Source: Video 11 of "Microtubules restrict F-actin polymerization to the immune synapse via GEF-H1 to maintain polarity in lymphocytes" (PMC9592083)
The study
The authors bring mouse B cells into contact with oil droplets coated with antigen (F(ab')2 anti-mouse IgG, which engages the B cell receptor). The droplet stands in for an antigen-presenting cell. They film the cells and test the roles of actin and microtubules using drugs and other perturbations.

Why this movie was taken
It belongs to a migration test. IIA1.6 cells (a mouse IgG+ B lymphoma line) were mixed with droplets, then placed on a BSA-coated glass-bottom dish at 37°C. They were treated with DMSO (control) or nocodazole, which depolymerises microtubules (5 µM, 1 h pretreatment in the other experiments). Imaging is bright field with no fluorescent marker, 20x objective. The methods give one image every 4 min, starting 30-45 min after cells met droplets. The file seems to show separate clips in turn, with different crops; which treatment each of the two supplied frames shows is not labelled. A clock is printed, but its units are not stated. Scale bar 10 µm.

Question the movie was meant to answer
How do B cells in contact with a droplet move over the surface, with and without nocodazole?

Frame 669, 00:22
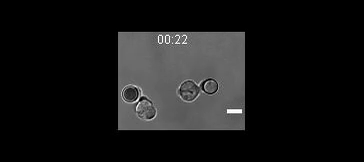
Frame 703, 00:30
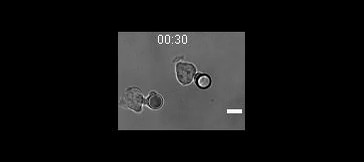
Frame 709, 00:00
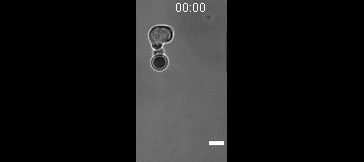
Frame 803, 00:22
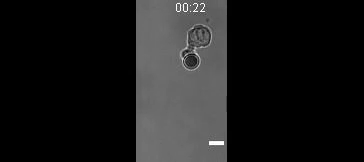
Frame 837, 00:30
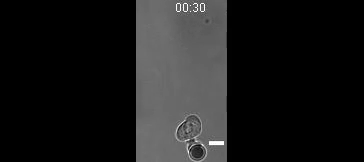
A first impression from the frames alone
Droplets in two separate clips swing to the same side at about the same clock time, as if they were vanes in a shared current. Seen: from about 00:10 to 00:21 the droplets of both paired cells lie mainly on one side of their bodies. By 00:26 both lie on the opposite side. In the last clip the droplet is on that first side at 00:10, lateral at 00:15-00:20, on the opposite side by 00:22-00:25, and still mostly there at 00:30. The match is imperfect: orientations differ at 00:00-00:06, and one paired cell is still on the old side at 00:22. Inference: the similar background and 10-11 µm droplets suggest these clips could be crops of one recording. A changing medium current could then rotate tethered droplets and also draw the last cell along behind its load. That would make part of the 'lost direction under nocodazole' an external effect on cells with large droplets. Independent turning by three cells could also match by chance. The earlier notes argued against uniform flow within the pair but did not compare clips.

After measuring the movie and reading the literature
Droplets swing independently, not in a shared current
Oil droplets carried by three drug-treated B cells each swing round their cell, but the two filmed side by side swing in opposite directions and none of the three turns in step, so the apparent match gives no good evidence of a current in the dish.

The decisive tests, raw full fields and a flow map, are not available, and I could not establish that the two clips share a recording. What follows rests on three swinging doublets.

The first reader saw droplets held by three nocodazole-treated B cells swing from one side to the other at about the same clock time and suggested a current. That would matter, because it could mimic the lost direction that the paper attributes to microtubule loss.

The named poses are mostly there. In the pair, each droplet sits above its cell in 10 of 12 images from 00:10 to 00:21, and both are below at 00:25-00:26; the last cell's droplet is down from 00:22. Following every image breaks the match. The pair share one field, yet one droplet reaches the lower side by turning 183 degrees counter-clockwise and the other 143 degrees clockwise, and they point 106-140 degrees apart in all three images at 00:22-00:24. The opposite rotation survives placement error and automatic refinement of droplet centres. The last cell's droplet is above in only 2 of the 12 images. Turns are uncorrelated in 3 of 3 pairings.

Some numbers lean the other way. Against random walks with the same turns, alignment of the three gives p 0.07, and individual pairings give p 0.02-0.12, uncorrected; shift nulls were more favourable still. Droplet steps in the pair correlate at r 0.29, p 0.01, but at r 0.12, p 0.20 relative to their own cells. A treated and a control cell, under different treatments, give the largest whole-clip correlation, 0.59. Simulated vanes with up to 40 degrees of scatter would give values as low as the pair's in at most 0.4% of runs, but a 60-degree vane would in 17.5%. A strong current is therefore excluded for the pair and a weak one is not.

The ordinary reading is that each cell reorients by itself. These three cells turn 25-30 degrees per image, against 7 in two controls; the fourth treated cell turns only 8. This agrees with Figure 8I and with frequent turning of nocodazole-treated T cells. The mechanism was not tested here. The authors used a chamber built to limit flows.

One thing stays unexplained: the last cell runs 63 um with its droplet in front. Of the four treated cells, it is the only one with such runs. One cell cannot separate crawling from dragging.

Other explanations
1. Weak or noisy shared current biasing droplets: about 9%.
- For: the uncorrected alignment values and the A-B droplet-step r of 0.29.
- Against: opposite senses of rotation; the 0.29 falls to 0.17 without its three best steps, and droplet motion relative to the cell gives r 0.12, p 0.20. A drifting speck, if a single body at 00:09-00:12, moves at 3.7-8.2 um/min, but B points against it (cosine -0.48 to -0.98) and A across it (-0.43 to 0.11). One speck is not a flow map. The chamber was built 'to limit flows'.

2. A strong shared current: about 1%. Excluded for the pair by the simulation; not tested for the last cell alone.

3. The last cell dragged behind its droplet by a local current: about 6%.
- For: L runs 63 um with the droplet in front from 00:21 to 00:30, cosine 0.99. All 5 of its 9-step windows with over 25 um net movement are droplet-first; N is droplet-behind in 22 of 22, B in 1 of 1, and A has none.
- Against: over the same clock times A moved 8 um and B 22 um, both upward, which counts only if the clips share time. Cell-driven droplet-first movement fits equally. Not settled.

4. Stage drift or splicing: about 2%. The fixed speck in the last clip drifts about 3 px over 31 images and the one in N about 1 px. Translation cannot rotate a doublet.

Shared recording: cannot tell. Median grey 103 and 105 is weak support; background changes do not match (patch step r -0.16, raw r -0.40; median step r 0.06), but small patches make this indecisive.

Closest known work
PMC9592083 (source, opened): same movie; reports less directional migration under nocodazole. It does not measure droplet orientation.
PMC2808253 (opened): nearest outside paper. Nocodazole-treated T cells turn often, lack a stable uropod and keep their speed; ROCK inhibition restores persistence. Same: unstable migration axis. Differs: T cells on ICAM-1, no carried antigen droplet.
Left as new: only a negative check, that droplet orientation in 3 treated doublets is not in step, plus 1 unexplained droplet-first run.
Searches on flow artefacts and B cells carrying beads gave no closer title or opening; those papers were not opened.

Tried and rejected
Automatic droplet finding by Hough circles was unreliable. Circular-shift nulls made A-B and B-L look significant; shifts are few and lenient for slow trends, so random-walk surrogates were added, which weakened but did not abolish the hint. Background intensity and speck tracks did not settle whether clips share a recording. Automatic speck detection was mostly compression noise. N position 13 repeats image 12, a single-point error. The first version of this report gave B-L as 8 of 9 images; the count is 9 of 9, or a median of 8 of 9 with 2 px placement error.

